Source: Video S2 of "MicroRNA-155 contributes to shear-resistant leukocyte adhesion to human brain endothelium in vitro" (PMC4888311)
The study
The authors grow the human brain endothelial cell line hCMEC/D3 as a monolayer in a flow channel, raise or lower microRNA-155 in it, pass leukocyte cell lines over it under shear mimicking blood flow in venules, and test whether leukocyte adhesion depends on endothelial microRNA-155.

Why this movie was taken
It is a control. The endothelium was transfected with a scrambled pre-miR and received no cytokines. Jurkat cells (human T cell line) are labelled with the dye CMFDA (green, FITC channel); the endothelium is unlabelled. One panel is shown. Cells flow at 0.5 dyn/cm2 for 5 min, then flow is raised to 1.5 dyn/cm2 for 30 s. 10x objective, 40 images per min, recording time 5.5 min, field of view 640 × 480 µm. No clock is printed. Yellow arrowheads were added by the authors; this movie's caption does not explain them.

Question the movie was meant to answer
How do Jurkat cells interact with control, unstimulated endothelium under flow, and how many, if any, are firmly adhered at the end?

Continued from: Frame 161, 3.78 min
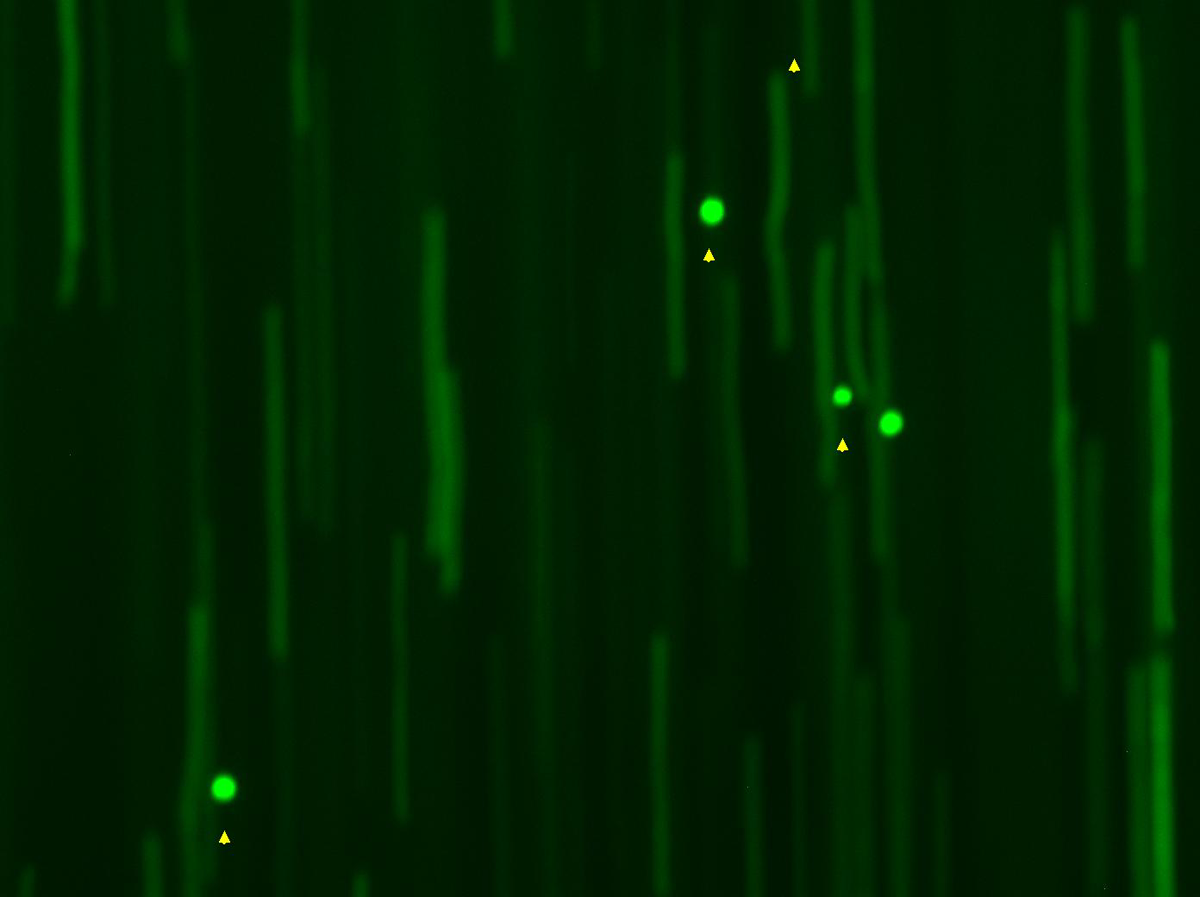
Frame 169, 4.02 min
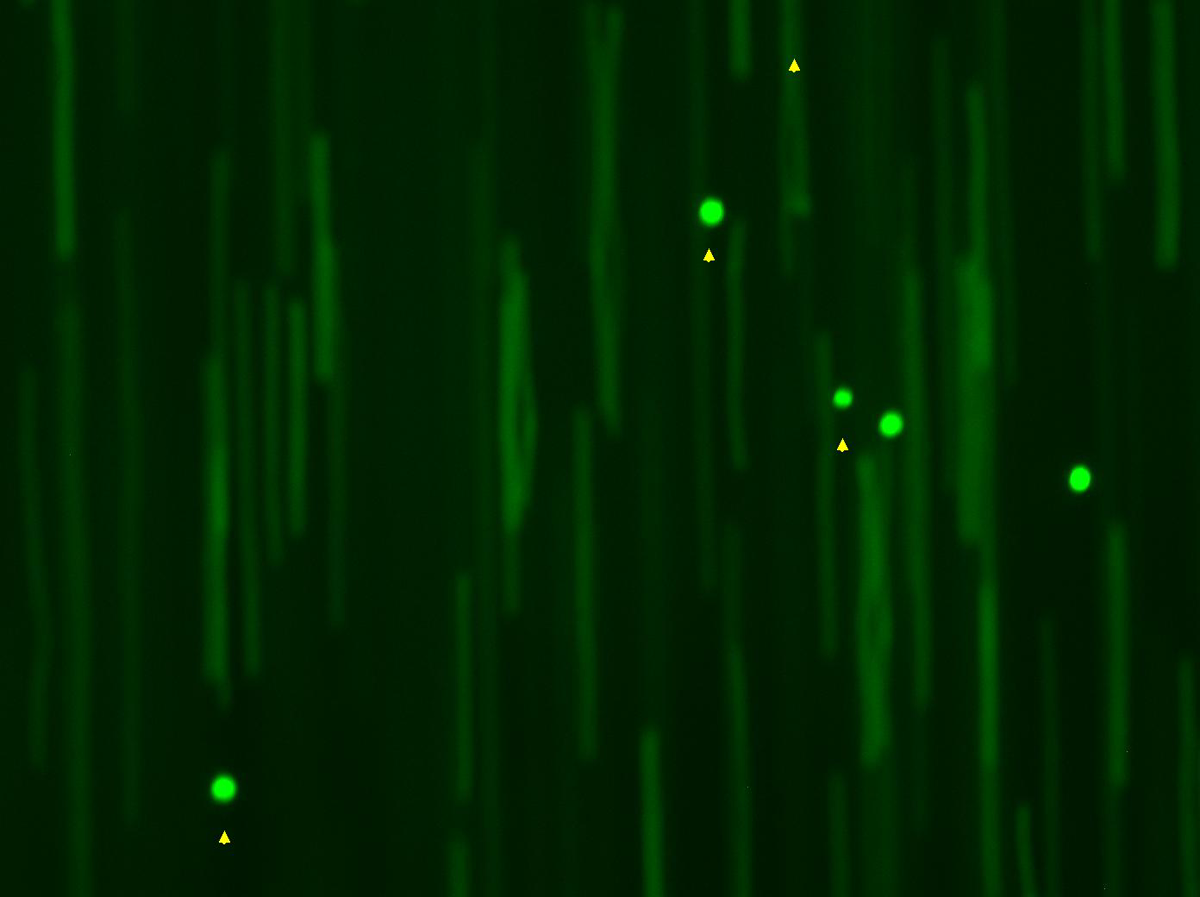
The unstimulated endothelium has just caught a fifth Jurkat cell, and here the braking itself is visible. At 3.99 min a bright round cell sits at the downstream end of a faint tail about 35 µm long. The cell was still moving fast early in that exposure, then slowed sharply within 1.5 s or less. It crept another 6 µm or so by the next image, about 3 to 4 µm/s, and looks slightly elongated along the flow, so it is tethered but not yet arrested. Such abrupt capture suggests that a few bonds, perhaps α4β1 with basal VCAM-1, took the load at once.

The four earlier cells moved about 1 µm or less, so their adhesion holds, including the small cell's.

About 75 µm downstream of the uppermost arrowhead, the wall has a spot that repeatedly detains passing cells. Traces brighten and swerve there at 3.90 and 3.96 min, with fainter signal at 3.99 and 4.02 min, and the same spot briefly held or diverted cells at 2.05, 2.87 and 3.17 min. The swerves suggest an unlabelled obstacle, perhaps a rounded or protruding endothelial cell, though a sticky patch is possible. None is held. Most others still sweep past.

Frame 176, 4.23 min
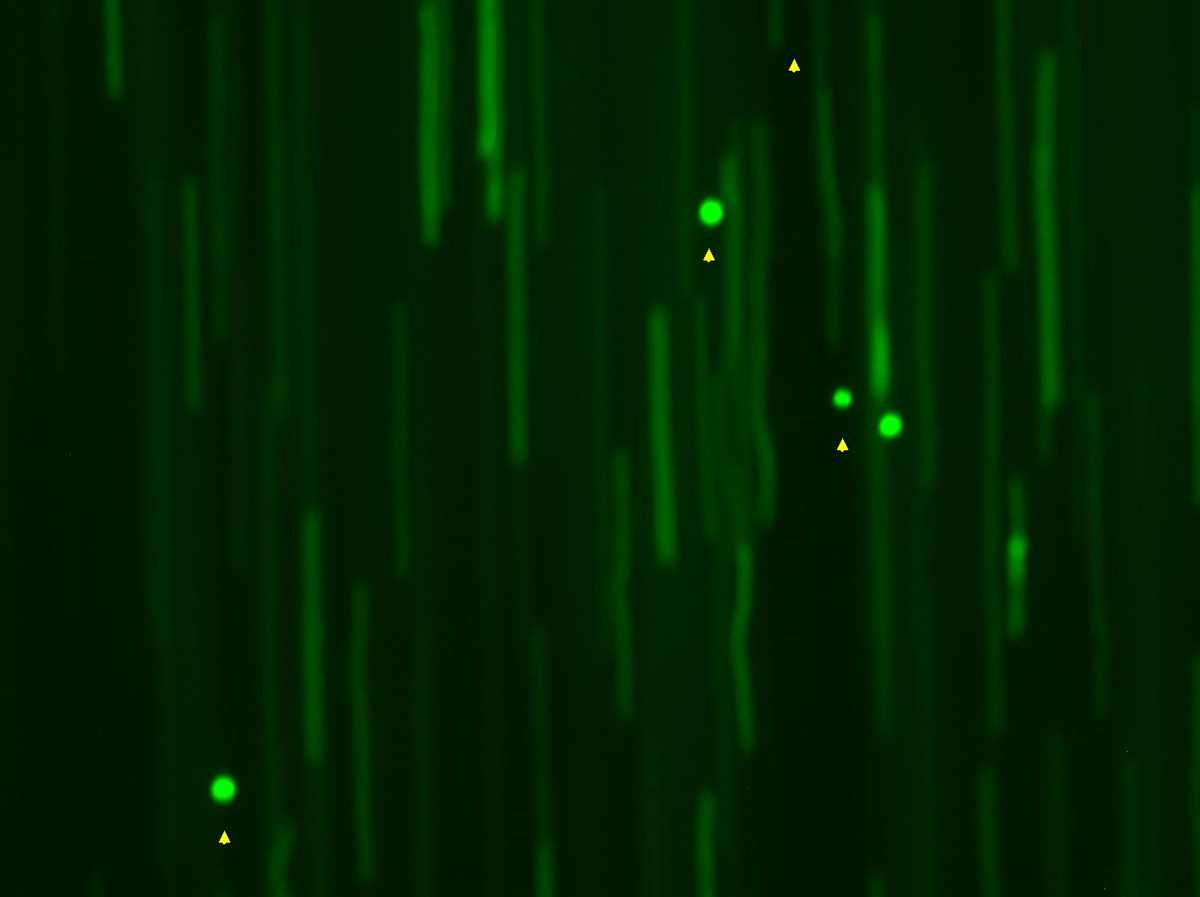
The unstimulated endothelium has lost its fifth Jurkat cell: the abrupt capture lasted only about 2 to 4 s. By 4.05 min the cell's resting place is empty, and a bright trace about 75 µm long starts roughly 25 µm downstream on the same path, so it was probably this cell leaving. The trace is shorter than those of most free cells, suggesting it was still slowed by residual bonds or by rolling along the wall. The few bonds that took the load at once evidently failed before more could form.

At 4.23 min another cell leaves a bright spot midway along an 85 µm trace, most simply a pause and release within one exposure. Such tethers probably broke before integrins could strengthen them on basal ICAM-1 or scarcer VCAM-1.

The four older cells stayed within about 1 µm, so durable adhesion remains distinct from these fleeting contacts. The uppermost arrowhead is still empty.

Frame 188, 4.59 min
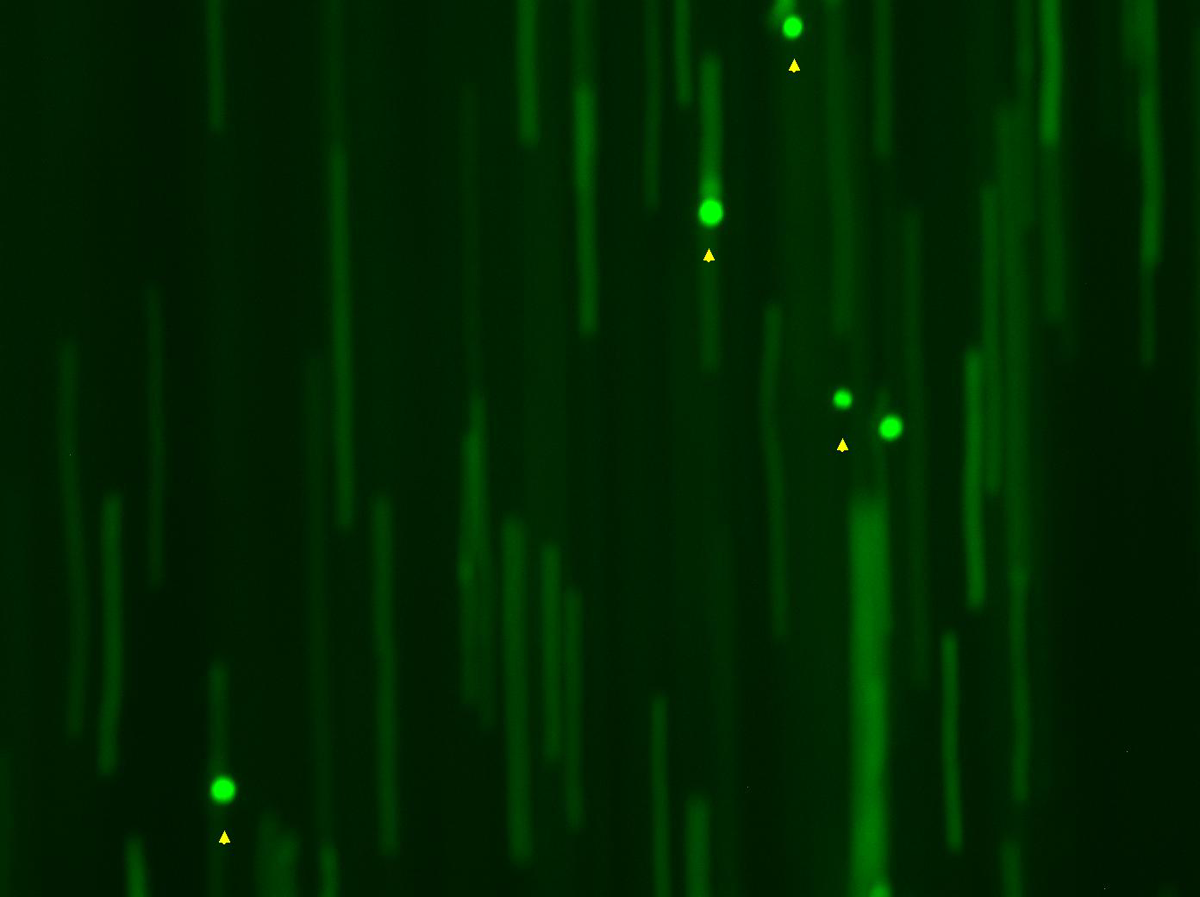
The unstimulated endothelium has arrested another Jurkat cell, so five are now held, but it arrived as one of a touching pair whose partner was torn away. The pair was at the upstream edge of the field by 4.35 min and slid about 16 µm in the next image interval, stopping just upstream of the uppermost arrowhead, the last empty mark. By 4.41 min the downstream cell was leaving, drawn out as a bright spot with a trace about 90 µm long. The upstream cell stayed, crept about 3 µm by 4.47 min, then held still. It was probably anchored by integrin bonds of its own, LFA-1 or α4β1 with basal ICAM-1 or scarcer VCAM-1, which its partner lacked. Losing the partner also cut the drag on it. It has already outlasted the lost fifth cell.

At 4.29 min a cell paused at the recurring spot downstream of this arrowhead, and at 4.47 min another paused just downstream of the small arrested cell; both left within seconds. Contact with the arrested cell, or slower flow in its wake, may have helped the second to pause.

Of the four older cells, the three marked ones moved under 1 µm. The unmarked one, beside the small cell, crept about 1.3 µm. Most passing cells still fail to attach.

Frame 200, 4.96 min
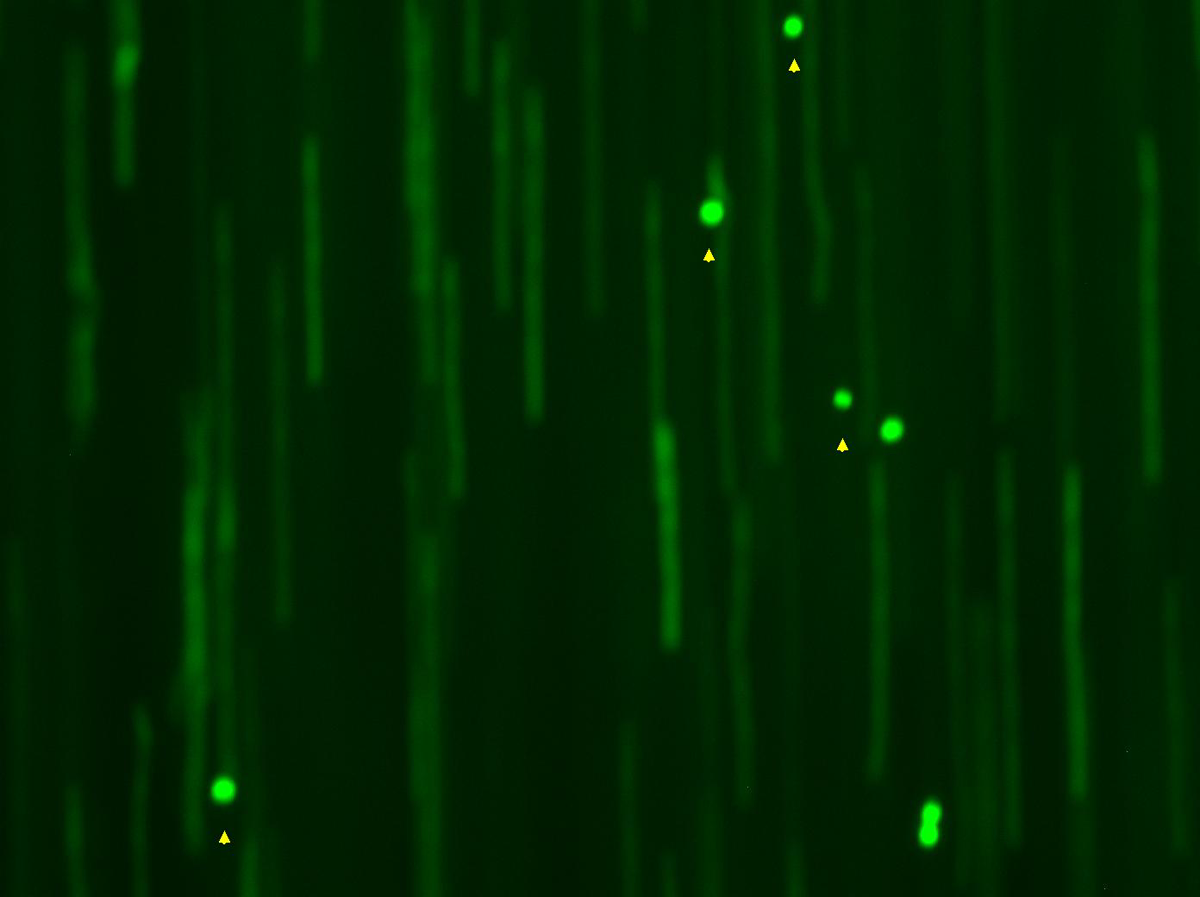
The unstimulated endothelium still holds its five arrested Jurkat cells as the low-shear period ends, and something new has just stopped or slowed near the downstream edge of the field. It was absent 3 to 4 s earlier and appears as two touching bright lobes about 12 µm apart, lined up with the flow. This is probably a pair of Jurkat cells, either a small clump or an incompletely separated dividing pair. A single cell that paused twice within one exposure could look similar. One image cannot show whether it is arrested, and earlier abrupt captures lasted only seconds.

The cell at the uppermost arrowhead has not moved detectably, so its arrest looks stable. Three others are just as steady, while the unmarked neighbour of the small cell shifted about 1 µm downstream, perhaps a hint of weaker anchorage. Free cells still leave streaks about 150 to 200 µm long, so the shear step has not visibly begun, and bond strength remains untested.

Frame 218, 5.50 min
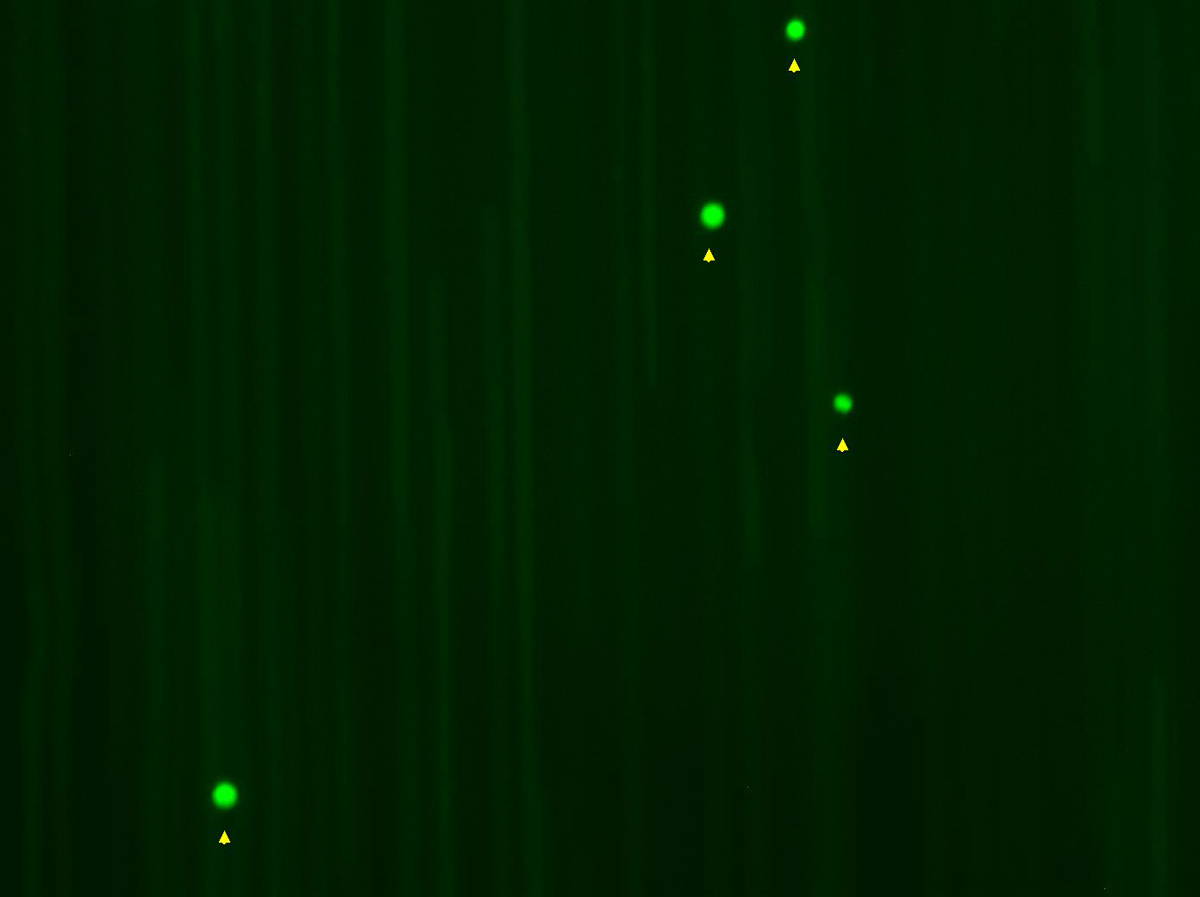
The unstimulated endothelium ends with four firmly adhered Jurkat cells, one at each arrowhead, after flow swept off its unmarked fifth. That cell, held for over three minutes, crept about 7 µm from 5.02 to 5.23 min while free cells still left short streaks, so its bonds were already failing at low shear. Flow then faltered: at 5.29 min dozens of free cells appear as nearly resting round bodies, and nearby traces are beaded, probably because the pump halted and restarted in jerks. The weak cell stopped creeping in the halt, slid about 35 µm by the next image as flow resumed, and another 25 µm by 5.44 min. At 5.47 min most streaks have become faint and much longer, as expected at 1.5 dyn/cm2, and the cell is gone, leaving a trace from its last position. Faster flow therefore probably completed a failure that had begun earlier.

The two-lobed object was a true pair: it slid about 25 µm, began to separate at 5.17 min, and both cells had left by 5.32 min.

Under the faster flow, seen only in the last two images, the marked cells shifted about 1 to 2 µm downstream by unequal amounts, so they probably lean or slip slightly, beyond any stage drift. Their bonds, probably integrin-based, hold, though I can verify this only for seconds. The arrowheads thus mark the final survivors: a low background without cytokines.

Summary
Jurkat T cells are carried by shear over unstimulated brain endothelium. They arrest only when bonds to the wall form faster than drag breaks them.

- 0–0.6 min: Broad, shifting CMFDA bands suggested cells passing above the wall.
- From about 0.9 min: Narrower streaks (mostly 150–300 µm) showed cells moving near the endothelium at probably 100–200 µm/s or more.
- By 1.66 min: Two cells had been captured; both slid 25–40 µm before stopping.
- 2.8–3.6 min: A third cell stopped, then a small fourth one, which braked from about 4 µm/s.
- About 4.0 min: An abrupt capture failed within 2–4 s.
- 4.35–4.47 min: A touching pair arrived; one cell was swept off and the other arrested, making five.
- From 5.05 min: The unmarked early cell crept. Flow nearly halted at 5.29 min, and the cell slid about 35 µm as flow resumed.
- 5.47 min: Streaks became much longer and this cell was gone.
- 5.50 min: Four cells remained.

The bonds are probably Jurkat LFA-1 or α4β1 on basal ICAM-1, which hCMEC/D3 expresses constitutively (PMC4409718), or on scarcer VCAM-1. The movie labels neither these molecules nor the endothelium.

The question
Most Jurkat cells pass the control endothelium without stopping. Some tether for seconds, and four are firmly adhered at the end, one at each arrowhead (5.50 min). The frames at 1.30 min (no cell held), 3.78 min (four held, one of them later lost) and 5.50 min show this progression.

The movie answers clearly for this field. Resistance to 1.5 dyn/cm2 is only partly shown: faster flow appears between 5.44 and 5.47 min and is seen in only two images, not the stated 30 s. Rates here use the frame labels; at the stated 40 images per minute they would be about 20% higher. One field cannot give the variability of this background or show an effect of microRNA-155. For scale, one field of the study's cytokine-stimulated scrambled control held about 80 or more bright bodies at its end.

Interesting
1. A long-held cell detached. The unmarked cell stayed over three minutes, began creeping at low shear, slid when flow stopped and restarted, and left as flow rose. The order is certain, the cause is not: its bonds may have aged, a passing cell may have struck it, or the unsteady flow may have broken them. Tracking many cells under steady and interrupted shear, with integrin activation reporters, would test this.

2. One spot kept detaining cells. About 75 µm downstream of the uppermost arrowhead, passing cells paused or swerved at 2.05, 2.87, 3.17, 3.90 and 4.29 min, yet none stayed. An unlabelled protruding cell is likelier than a patch of ligand, because traces bend around it. Confidence is moderate. Phase images of the same field, with ICAM-1 and VCAM-1 staining, would tell.

3. Arrested cells stayed round. Even after minutes, the retained cells showed no evident spreading or directed crawling. Resting endothelium may supply too little chemokine or integrin ligand to polarize them. Confidence is moderate, since 10x fluorescence could miss thin protrusions. Higher-magnification phase imaging, with and without added CXCL12 or cytokines, would tell.

